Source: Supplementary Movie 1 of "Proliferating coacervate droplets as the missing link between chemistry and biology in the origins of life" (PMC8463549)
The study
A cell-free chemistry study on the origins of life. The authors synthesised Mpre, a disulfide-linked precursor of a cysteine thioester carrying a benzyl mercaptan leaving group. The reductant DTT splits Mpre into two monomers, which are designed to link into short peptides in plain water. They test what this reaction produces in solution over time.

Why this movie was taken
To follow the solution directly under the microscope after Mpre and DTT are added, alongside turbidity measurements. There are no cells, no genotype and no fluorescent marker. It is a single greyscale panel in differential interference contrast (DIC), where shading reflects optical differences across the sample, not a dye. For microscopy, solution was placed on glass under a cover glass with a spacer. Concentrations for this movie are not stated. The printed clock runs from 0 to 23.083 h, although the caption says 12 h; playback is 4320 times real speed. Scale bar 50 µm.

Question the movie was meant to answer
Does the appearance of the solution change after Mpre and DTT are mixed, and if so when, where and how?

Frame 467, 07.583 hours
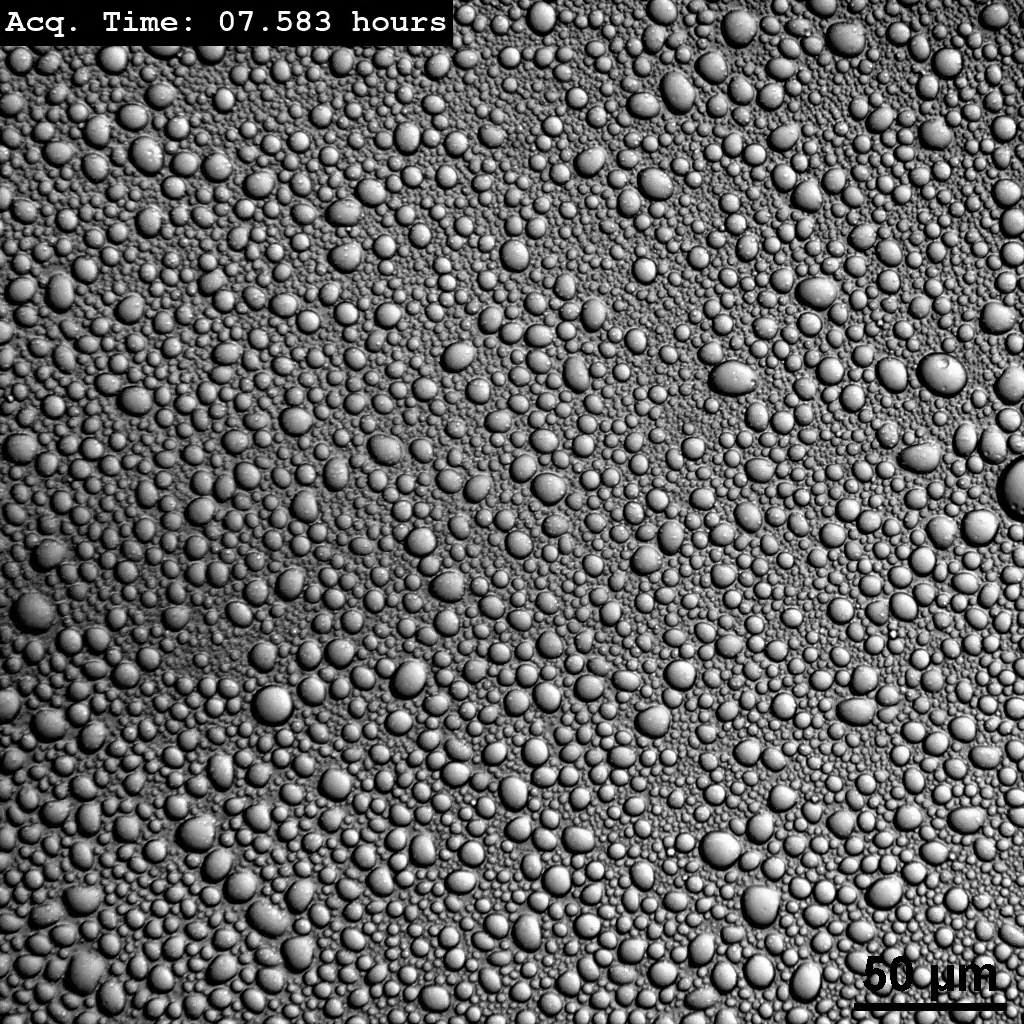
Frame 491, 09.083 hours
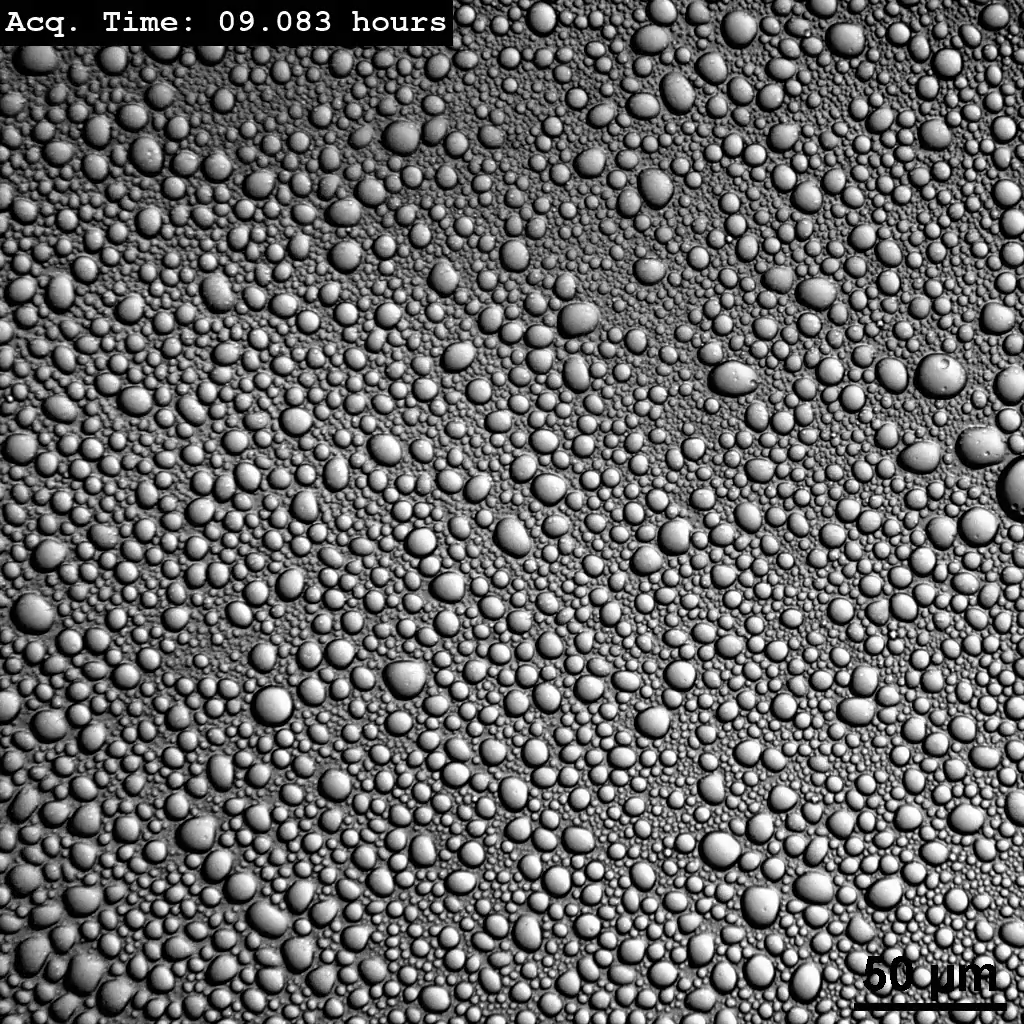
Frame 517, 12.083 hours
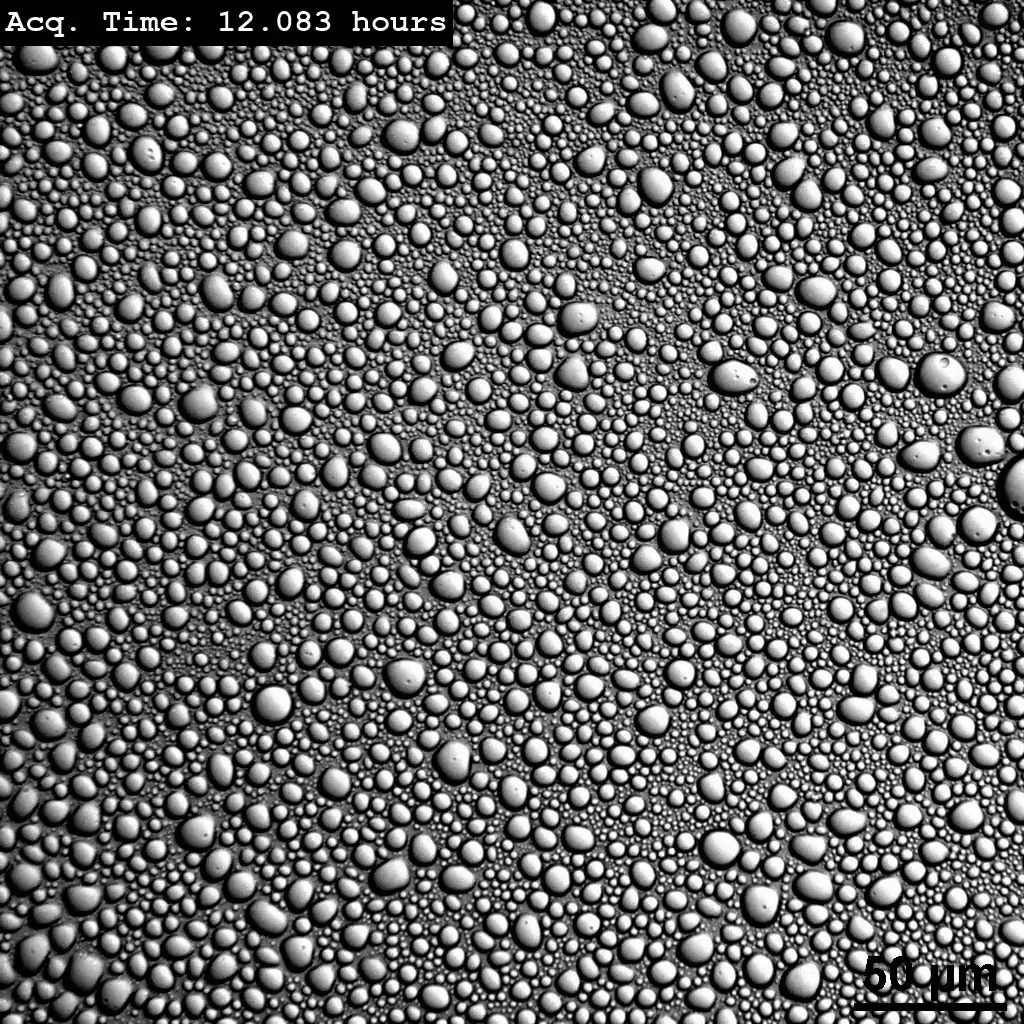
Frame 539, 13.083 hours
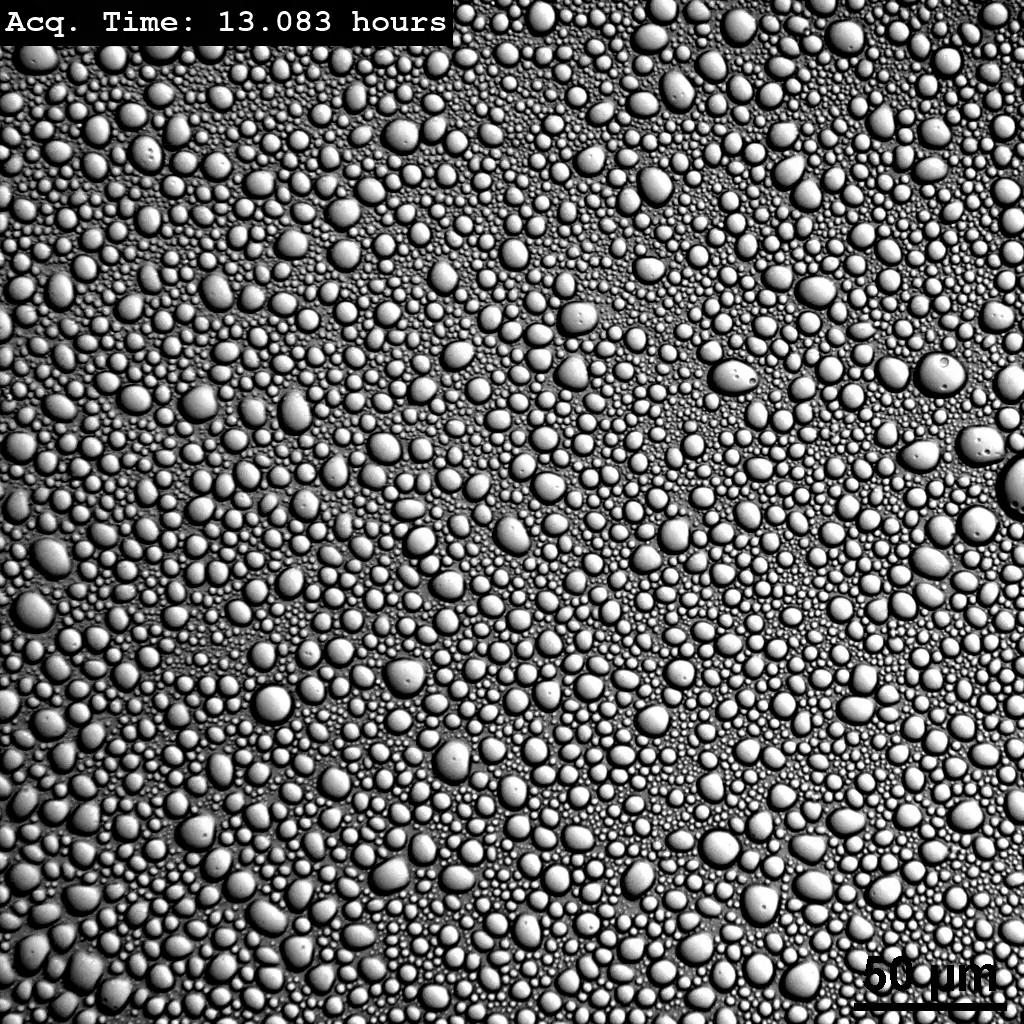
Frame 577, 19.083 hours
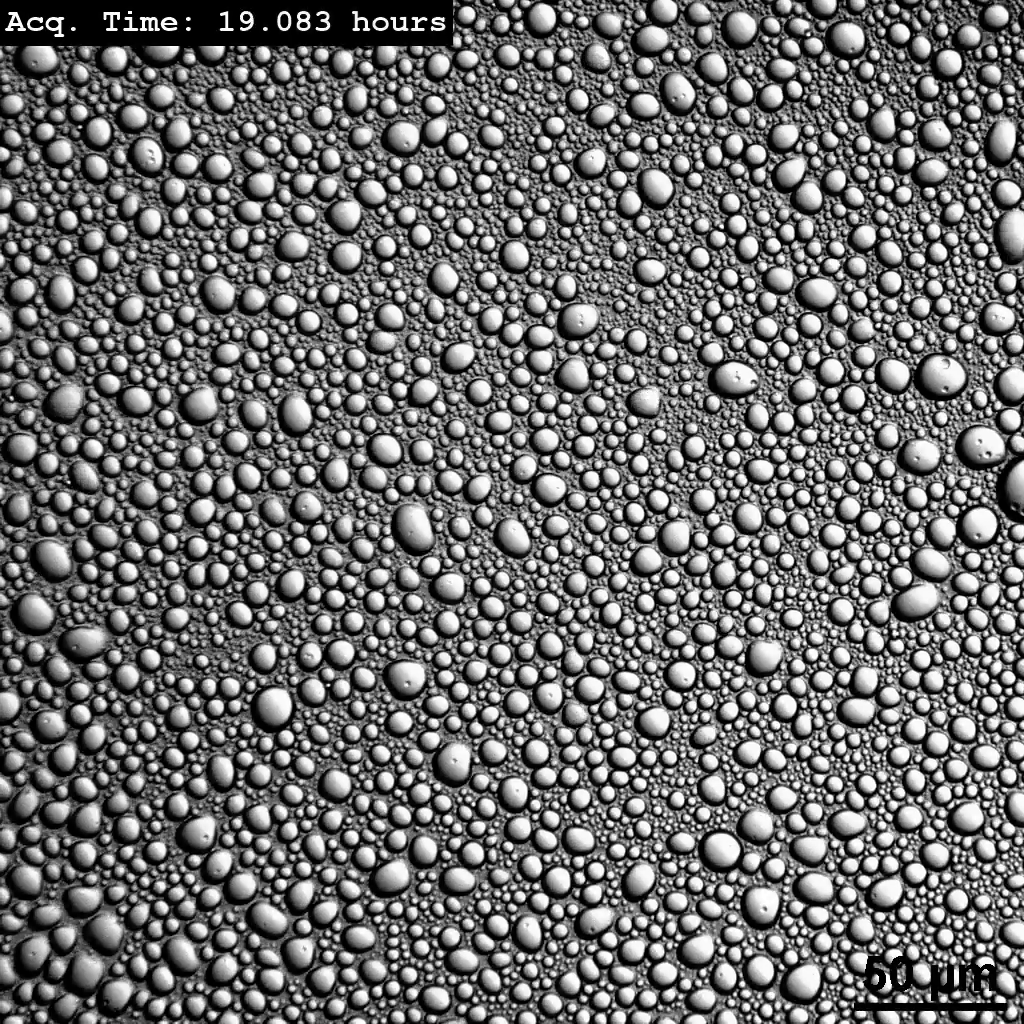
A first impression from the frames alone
New internal compartments appear hours after mixing and slowly grow inside existing droplets. Frames: small dark marks appear inside several large droplets from about 7.6-9 h, are clear by 10 h, and are larger by 17-23 h. The older oval right of centre looked smooth in the sharp 5.583 h view and gained a mark without an obvious later merger, so capture of a particle does not easily explain it. Inference: an initially uniform liquid may be unmixing internally as its composition changes, for example by expelling water, separating benzyl mercaptan from peptide, or nucleating solid. Trapped water and focus changes are the ordinary alternatives. The background predicts no internal structure.

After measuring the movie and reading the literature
Droplet mergers may leave slowly appearing pinned spots
Tiny dark spots appear inside peptide droplets on glass, more often than chance over gaps that lay between droplets before they merged (33 of 47), as if pockets of water had been sealed in; that they are water, and that they truly swell, is untested.

No z-stack, dye, quench or repeat recording exists, so what the marks contain and why they form is untested. What follows concerns one recording; the second movie is a crop of it.

Droplets of peptide and benzyl mercaptan form after Mpre and DTT are mixed, grow and merge on the glass. The first reader saw dark marks appear inside large droplets from about 7.6-9 h and suggested internal unmixing.

The marks are real: I picked 52 at 17 h. Some emerge hours after their droplet covered the site, for example one unresolved at 3.9-5.6 h, 0.4 um at 6.6 h and 1.3 um at 17 h. Growth is mixed. Integrated darkness rose from 10 to 15 h in 39 of 49, but width rose in only 27 of 42, central depth was flat, and the two oldest marks did not grow late. Onset is also confounded: 23 of 52 were first seen, by eye, at 8.08 or 10.08 h, sharp epochs following blurred ones.

The stated timing is wrong for some marks. The oval's largest was visible in a precursor by about 0.1 h and inherited. The oval formed by fusion just before 5.583 h, so it was not an old, smooth droplet, and it already carried that mark. Its other two marks followed one to two hours later.

Position is the best clue. Marks keep their place in the image within frame jitter. Before the covering fusion, 33 of 47 sites lay in gaps between large droplets, against 21.6 expected from other points of the same droplets (p=0.002; edge-matched p=0.002). Against this, 14 of 47 did not, 13 of 46 edge-matched ranks were below 0.5, and marks sharing a droplet are not independent, so p is optimistic. The cropped movie shows one three-way fusion with a mark near the meeting point.

I infer that fusion on glass seals pockets of surrounding fluid (about 0.55), which may later enlarge (about 0.45). At 23 h averaged marks are shaded opposite to the droplets, consistent with water, but only one focal plane shows this clearly and numerical polarity tests failed. Unmixing alone (0.25), debris (0.15; at least one elongated mark) and focus as the source of apparent growth remain open.

The source shows the marks in Fig. 2d at 27 h without comment in the passages read; several figures were not opened. Entrapment at fusion of surface droplets is published (PMC9977408), as is reaction-driven vacuole growth (PMC10275875). Only the hours-long delay might be new.

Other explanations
1. Internal unmixing as composition changes, the first reader's view (about 0.25 as sole cause; may also drive growth of sealed pockets). For: delay of hours, many first seen at 8-10 h. Against: preference for former gaps (33 of 47 against 21.6), fixed positions, and marks present from about 0.1-0.65 h. 
2. Debris or glass defects as nucleation or pinning sites (about 0.15). For: fixed positions; a frame-1 fragment under one elongated mark. Not measured: how many of the 52 sites had a particle at frame 1. Against: glass defects alone do not predict the gap preference. 
3. Focus or display (under 0.05 for the marks' existence; about 0.3 for much of the apparent delay and growth). For: onset clusters in sharp epochs and central depth is flat from 10 to 15 h. Against: marks persist through refocusing, and integrated darkness rose in 39 of 49. 
4. Solid or crystal (about 0.05): opposite shading at 23 h argues against a denser body but does not exclude it.

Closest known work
Nearest: PMC9977408 (passages opened). Water droplets adsorbed on an electrode fuse and entrap pockets of continuous phase, proposed as abiotic compartments. Same: surface droplets, capture at fusion, micrometre inclusions. Differs: water in an organic solvent, seconds, no hours-long growth in the passages read. 
PMC10275875 (passages opened): dilute vacuoles appear, grow and burst in DNA droplets under enzyme action; vacuoles are called general in liquid phases. Same: dilute inclusions growing during a reaction. Differs: enzyme-driven, minutes, bursting, not tied to fusion gaps. 
PMC8463549 (source, passages opened): shows the marks without comment in what I read. 
PMC9306657 (search listing only): silk coacervates inflate into vesicles. 
Left as possibly new: only a delay of hours between fusion and a visible pocket in a reacting peptide droplet. Four searches were made.

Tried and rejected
Automatic spot detection returned thousands of gaps between small droplets; two runs printed nothing, so marks were hand-picked at 17 h, which favours marks that end up visible. A first gap test (p=9e-6) was biased because late marks counted as uncovered; replaced by a check. Two numerical polarity tests failed their control, whole droplets giving no usable direction in a check (consistency about 0.04), and are not used. Depths before about 8 h in a check and pre-fusion sizes in a check measure gaps, not marks. One run crashed. Not measured: number of sites with a frame-1 particle, fraction of fusions that leave no mark, and any count of marks with a directly seen covering fusion.

